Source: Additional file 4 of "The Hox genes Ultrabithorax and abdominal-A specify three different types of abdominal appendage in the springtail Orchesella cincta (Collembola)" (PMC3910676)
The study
The authors set up lab culture and parental RNAi in the springtail Orchesella cincta. They inject double-stranded RNA into mothers and examine the offspring, to test what the Hox genes Ubx and abd-A do in the abdominal appendages. A normal larva has three pairs of thoracic legs, a collophore (ventral tube) on abdominal segment A1, a retinaculum (clip holding the furca) on A3 and a furca (jumping organ) on A4.

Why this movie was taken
It adds live behaviour to the description of the external anatomy of Oc-Ubx(RNAi) larvae, whose mothers received Oc-Ubx dsRNA. One larva is filmed in a single colour stereomicroscope view, with no fluorescent marker. Outlined arrows mark thoracic legs; the black arrow marks an appendage on A1. The first pair of legs is kept just under the head and is less visible. The object in the front is an empty eggshell. A hand-held-type digital camera was pointed at a computer screen showing the microscope picture, so resolution is low. Frame interval and scale are not given.

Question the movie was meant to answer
How does a larva with reduced Oc-Ubx hold and use its thoracic and abdominal appendages?

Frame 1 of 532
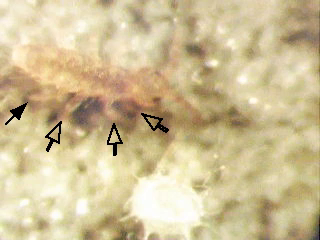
This springtail larva hatched from an egg whose mother received Oc-Ubx dsRNA, so Ubx was probably depleted while its segments were choosing which appendages to build. In a normal larva, three pairs of jointed thoracic legs carry the body, while the abdomen bears specialised appendages: the collophore on A1, a short midline tube that in springtails serves fluid balance and adhesion, then the retinaculum on A3, which latches the furca of A4 until a jump. Hox proteins give these serially related limb buds their different fates. If Ubx is what makes A1 build a collophore, its loss could let that segment follow a thoracic programme; the movie then asks whether the resulting appendage is also held and moved like a leg.

At the start the larva stands on the substrate with its head toward the forward-reaching antenna. The second and third thoracic legs reach down from the trunk, and the first is tucked beneath the head. Behind them, the marked A1 appendage extends from the underside as a slender process, more leg-like in outline than a stubby tube, though joints and claws cannot be resolved. No furca can be made out at this resolution, which does not show that it is missing. A single frame cannot yet tell whether the A1 appendage bears weight or moves.

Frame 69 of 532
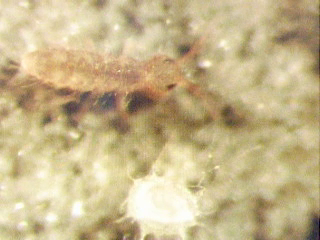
The larva is probing its surroundings more than walking: its antennae sweep while the trunk creeps forward by about a tenth of a body length. The head first dips and turns toward the eggshell, one antenna reaching down near it, then lifts and turns away as both antennae spread ahead. Springtail antennae carry touch and chemical sensilla, so this is probably sampling of the substrate, and it suggests that head and antennal motor control are working.

Even at this pace the limbs step. The A1 appendage starts almost level, pointing backward, then sweeps down and forward between about frames 7 and 15, its tip gaining several times more ground than the trunk. The third thoracic leg follows: between frames 20 and 22 it flips from a backward slant to a steep stance, a swing completed within about one update of the filmed screen, so its true duration is unknown.

From about frame 22 the A1 tip then stays near one place while the trunk creeps on, as a planted foot would. A self-driven sweep followed by a hold is leg-like, although a tip merely resting on or caught by the substrate could also hold still, and no weight-bearing can be seen.

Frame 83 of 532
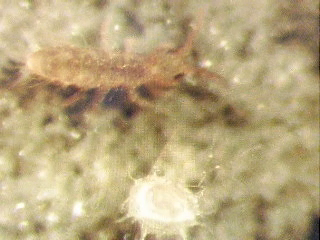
The larva steps with a run of limbs from back to front, and the A1 appendage is among them. Between frames 70 and 72 the slender process behind the legs, in the A1 position, jumps forward by about a tenth of a body length and becomes steeper while the trunk hardly moves, so the abdomen cannot simply have carried it. At nearly the same moment the third thoracic leg leaves its backward slant for a steep stance, and at frame 76 the second thoracic leg, planted almost straight down until then, swings forward and holds its new slant. In insects, forward walking sends leg swings from rear to front as a metachronal wave (PMC4126363), and this sequence resembles one that begins at A1.

After the swing, the A1 tip stays put as the trunk edges ahead, by about a twentieth of a body length over the whole interval. Swing followed by hold matches the swing and stance phases of a leg. It suggests that A1 has working muscles coupled to the walking rhythm, though force on the substrate cannot be seen.

Meanwhile the near antenna lifts from the substrate and reaches ahead, and the far one rises, so probing continues alongside stepping.

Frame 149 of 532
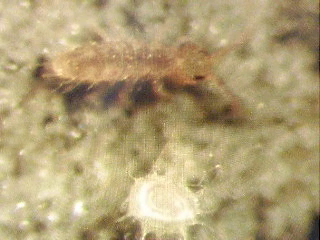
The larva pauses to probe, draws back, then walks. Around frames 93 to 106 the trunk slides backward by about a twentieth of a body length and has recovered by about frame 118, while the legs stay where they are; the animal probably shifts its body over planted feet as the head moves and the near antenna bends down. Where it can be seen, the tip of the A1 appendage also ends this rocking where it began, as a foot on the substrate would.

The limbs on the near side then step from back to front. The A1 appendage leaves its spot at frames 120 to 122, the third thoracic leg swings to a steep stance at 129 to 130, and the second thoracic leg swings forward at 134 to 135. By frame 136 the A1 appendage is again a distinct process slanting backward, its tip about a tenth of a body length ahead of its old place. The order repeats the earlier sequence, which makes chance movement of A1 less likely and fits control by the same walking rhythm.

The trunk gains roughly a sixth of a body length over the interval, most of it after frame 133, as the near antenna reaches down to the substrate ahead. Sampling before advancing is probably sensory-guided walking, though the larva could also be pausing spontaneously.

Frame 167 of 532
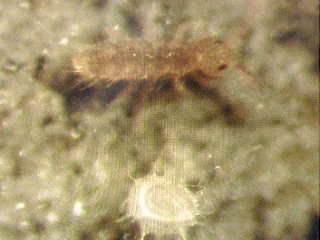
The larva keeps walking, and individual steps show how the body is driven forward. The trunk advances by just over a tenth of a body length. The third thoracic leg swings forward at frames 151 to 153 and the second at 155 to 157, hind leg before front as before. The third leg then keeps its foot at nearly the same spot while its base moves ahead, so it tilts rearward. That is a stance phase: the foot grips the substrate while leg muscles probably pull the trunk over it.

The slender process just behind, the A1 appendage by position, at first lies slanted well back and moves forward about as much as the trunk, so it could be carried or dragged. Between frames 165 and 166 it abruptly shifts forward and becomes much steeper, while the trunk gains almost nothing. Passive carriage does not explain that, so it is probably another swing of its own. The third thoracic leg is visible ahead of it at the same time, which supports the identification. Ground contact and load remain unseen.

The head also lifts and the near antenna rises off the substrate to reach ahead, so the larva keeps probing as it walks.

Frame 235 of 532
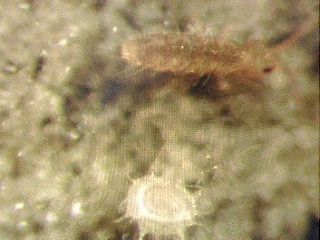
The larva covers ground by walking, advancing nearly a third of a body length without a jump. The back-to-front order of steps continues at the start: after the A1 appendage's shift just before this interval, the third thoracic leg swings forward at frames 174 to 175 and the second at about 178 to 180. The head first lifts, then swings down and to the near side with little forward gain, while the near antenna bends toward the substrate. From about frame 201 the head rises, the far antenna reaches ahead, and the trunk moves steadily forward. Probing before advancing recurs, consistent with touch or chemical input guiding walking, though a spontaneous pause would look similar.

Behind the third thoracic leg, a slender limb in the A1 position keeps its lower end near one place from about frame 176 to 214 while the trunk moves on by more than a tenth of a body length. It therefore slants ever farther back, then at frames 215 to 216 springs forward and stands steeper. The third thoracic leg also steps forward at about this time.

This is what stance followed by swing looks like in a leg, and the third thoracic leg seen just ahead makes A1 the likeliest owner. Whether the foot pushes the body or only trails until released cannot be told.

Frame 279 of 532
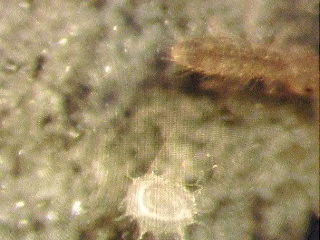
The larva resumes walking after a brief halt and again advances about a third of a body length without jumping. Its trunk barely moves until about frame 242 while the head lifts slightly and the near antenna reaches ahead. That antenna then angles down toward the substrate as walking restarts. The trunk goes on advancing to the end, when the head swings down and toward the near side, so the larva is probably steering or following the substrate. This repeats the earlier link between probing and walking, without proving that sensory input triggers it.

The restart begins with limb swings. At frames 242 to 243 the third thoracic leg flips forward to an upright stance and the slender limb behind it, in the A1 position, leaves its backward slant; the second thoracic leg follows by about frame 248. The third leg's foot then stays nearly in place to about frame 260 as the trunk moves over it.

Behind it the A1 candidate slants rearward, most clearly at frames 261 to 264, and at 265 to 266 shifts forward and becomes steeper. Because the third leg is visible ahead of it until about frame 260, this limb is probably A1. Its timing again matches a walking leg, but its base is hidden and no load on it can be seen.

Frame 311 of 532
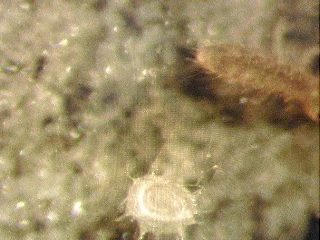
The larva is turning: the head swing at the end of the last interval now carries into the trunk, which supports the earlier reading that the larva was steering. Until about frame 295 the front of the body moves toward the near side while the rear tip gains little ground. The abdomen then follows faster, so the whole trunk ends more oblique and about a sixth of a body length farther on. In other walking insects and their relatives, turning comes from unequal strides on the two sides; that probably happens here, but the far legs are hidden.

From about frame 300 a slender process slants rearward beneath the hind trunk. It could be a trailing limb, either the third thoracic leg or the A1 appendage. The bright points near its end stay put as the body advances, so they are probably substrate glints rather than proof of a planted claw. The limbs overlap too much here to follow A1's steps through the turn, and the larva turns without any visible jump.

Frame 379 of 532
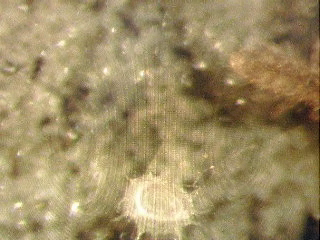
The larva slows almost to a halt, then walks on, still without jumping. The tip of its abdomen barely advances until about frame 341, then moves forward in uneven pulses, ending roughly a quarter of the visible trunk length farther on. The head and antennae are now out of view, so this pause cannot be tied to probing as earlier ones were. The hind trunk follows, as expected if legs farther forward are drawing it along, though most of their strides cannot be seen.

A pale, slender process slants rearward beneath the trunk around frame 345 and by frame 356 no longer reaches as far back. A limb slants rearward again at about frames 362 to 364 and more plainly from 370 to the end. This alternation fits repeated stepping. The limb could be the third thoracic leg or the A1 appendage, since the legs ahead are no longer separable enough to tell. The bright points uncovered behind the abdomen stay in place, confirming that they belong to the substrate and are not claws.

No rod clearly projects behind the bristly abdominal tip, so there is no sign of an extended furca; one folded underneath, or absent, would look the same here.

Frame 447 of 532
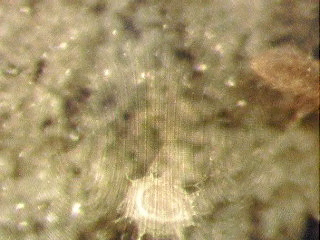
The larva pauses again and then resumes walking, so its locomotion remains a series of halts and advances, still without a jump. Its abdominal tip stays nearly in place until about frame 413, shifting no more than slightly, then moves forward against fixed substrate glints. The hind body gains roughly a fifth to a quarter of its visible length, probably pulled along as legs farther forward, now out of view, enter stance.

As the shadow moves off, a slender limb emerges beneath the hind trunk, reaching down and rearward to the substrate. At frames 442 to 445 it is a straight, shallow rod; at 446 it becomes steeper and looks bent, while its lower end stays near the same place. A jointed limb flexing over its foot would look like this, so the change is probably active, although a twist of the trunk could contribute.

Its position fits the A1 appendage or the third thoracic leg, and with its base hidden, even a lowered furca cannot be excluded. No swing or load-bearing is resolved. Nothing extends beyond the bristly abdominal tip, as before.

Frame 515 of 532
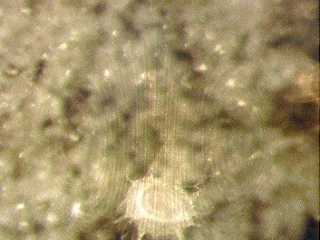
The larva keeps walking out of view. Its abdominal tip moves forward through most of the interval, slows briefly around frames 470 to 481, and advances fastest after frame 504. Uneven progress like this fits propulsion by successive leg strokes, though the legs driving it are hidden. The tip also drifts toward the near side, probably as the hind body follows the path set by the front.

The slender limb that reached down and rearward at frame 447 has left that position by frame 458, shifting forward much farther than the abdominal tip does. Rigid carriage with the body would not explain this. It fits a swing after stance, or a dragged limb springing free. Faint streaks later appear low at the edge of view, but cannot be tied to the same limb.

Because its base is hidden, the limb could still be the third thoracic leg rather than the A1 appendage. The larva makes no jump, and no extended furca shows behind the abdomen.

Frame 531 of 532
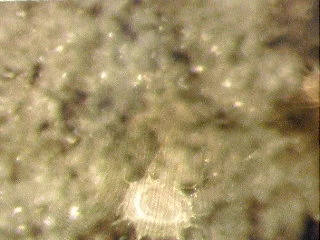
The larva has almost walked out of view, and its last advance is again uneven. The bristly abdominal tip barely gains ground on the fixed substrate glints until about frame 526, then moves ahead more quickly by frame 528 and almost stops; the final apparent shift is mostly camera movement. This fits a pulse of propulsion from hidden legs after a near-pause, though no stride can be seen. Fine pale streaks beneath the tip could be bristles, a trailing limb or part of a furca, so they identify no appendage.

Across the movie, the larva stands, probes, turns and walks without a jump, so its basic locomotor control works despite the Ubx dsRNA treatment. The marked A1 appendage is slender and leg-like, which fits Ubx normally steering A1 toward a collophore. It also moves like a leg: in the first half it repeatedly shifts forward faster than the trunk, and between some shifts its tip stays near one place while the body advances. Twice, around frames 121 to 135 and 166 to 180, its shift comes just before swings of the third and then the second thoracic leg. This supports stepping coordinated with the legs, although weight-bearing by A1 remains unproven. Not jumping says little about the furca, since no escape was provoked.

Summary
This larva developed with Ubx probably depleted by maternal dsRNA. In springtails Ubx specifies segment A1 (PMC7616481), and here the marked A1 appendage is slender and leg-like in outline (frame 1). The larva probes first, its head and antennae sweeping while the trunk creeps forward (to frame 69). Even then the A1 appendage sweeps down and forward (frames 7–15) and the third thoracic leg swings (frames 20–22). Near-side limbs then step from back to front: A1 and the third leg together, then the second (frames 70–76), and A1, third, second in turn (frames 120–135 and 165–180). In between, the body rocks back and forth over the feet while the larva probes (frames 93–118). It advances about a third of a body length in each of the next two long bouts (frames 167–235 and 235–279). It then turns, head first and abdomen following (frames 279–311). Its front passes out of view, and the hind body keeps moving in halts and advances until the larva has almost gone (frame 531). It never jumps. Its basic locomotor control therefore works, and the A1 appendage joins the stepping rhythm.

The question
The movie answers much of this. The larva holds the second and third thoracic legs downward beneath the trunk, with the first tucked under the head (frame 1), and both visible legs step. The A1 appendage extends from the underside behind them, like an additional leg slanting backward. It shifts forward on its own while the trunk hardly moves (frames 7–15, 70–72, 165–166), and a limb in its position does so again at frames 215–216, 242–243 and 265–266. Between some of these shifts its tip stays near one place while the body advances (frames 22–70 and 176–214), as in stance. The larva thus uses A1 much as a walking leg. Force or weight-bearing by A1 is unproven, limbs seen after about frame 280 cannot be assigned, and use of the retinaculum or furca cannot be resolved.

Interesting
1. A1's shifts just before the third and second thoracic legs swing (frames 120–135 and 165–180) resemble the back-to-front metachronal wave of insect walking (PMC4126363). The altered segment may have gained leg muscles and motor neurons driven by the walking circuit. Confidence in the movement is fairly high, in its neural cause low, because load from neighbouring legs could also trigger it. High-speed side and ventral filming, with muscle and motor-neuron staining, would test this.

2. Walking bouts alternate with halts, and antennal reaching often precedes an advance (frames 83–149, 235–279). Touch or chemical input may gate walking. The pattern is moderately certain, its cause is not, and without a control it cannot be tied to Ubx. Comparing control and RNAi larvae, with antennae intact or trimmed, would help.

3. The larva walks and turns without obvious falling, although its A1 appendage looks unlike a collophore. In springtails the collophore serves adhesion and fluid balance (PMC6351550), so level walking may not need it. Confidence is low, because some collophore function could persist. Grip on tilted, smooth surfaces and survival in dry air could be compared with controls, alongside ventral electron microscopy.

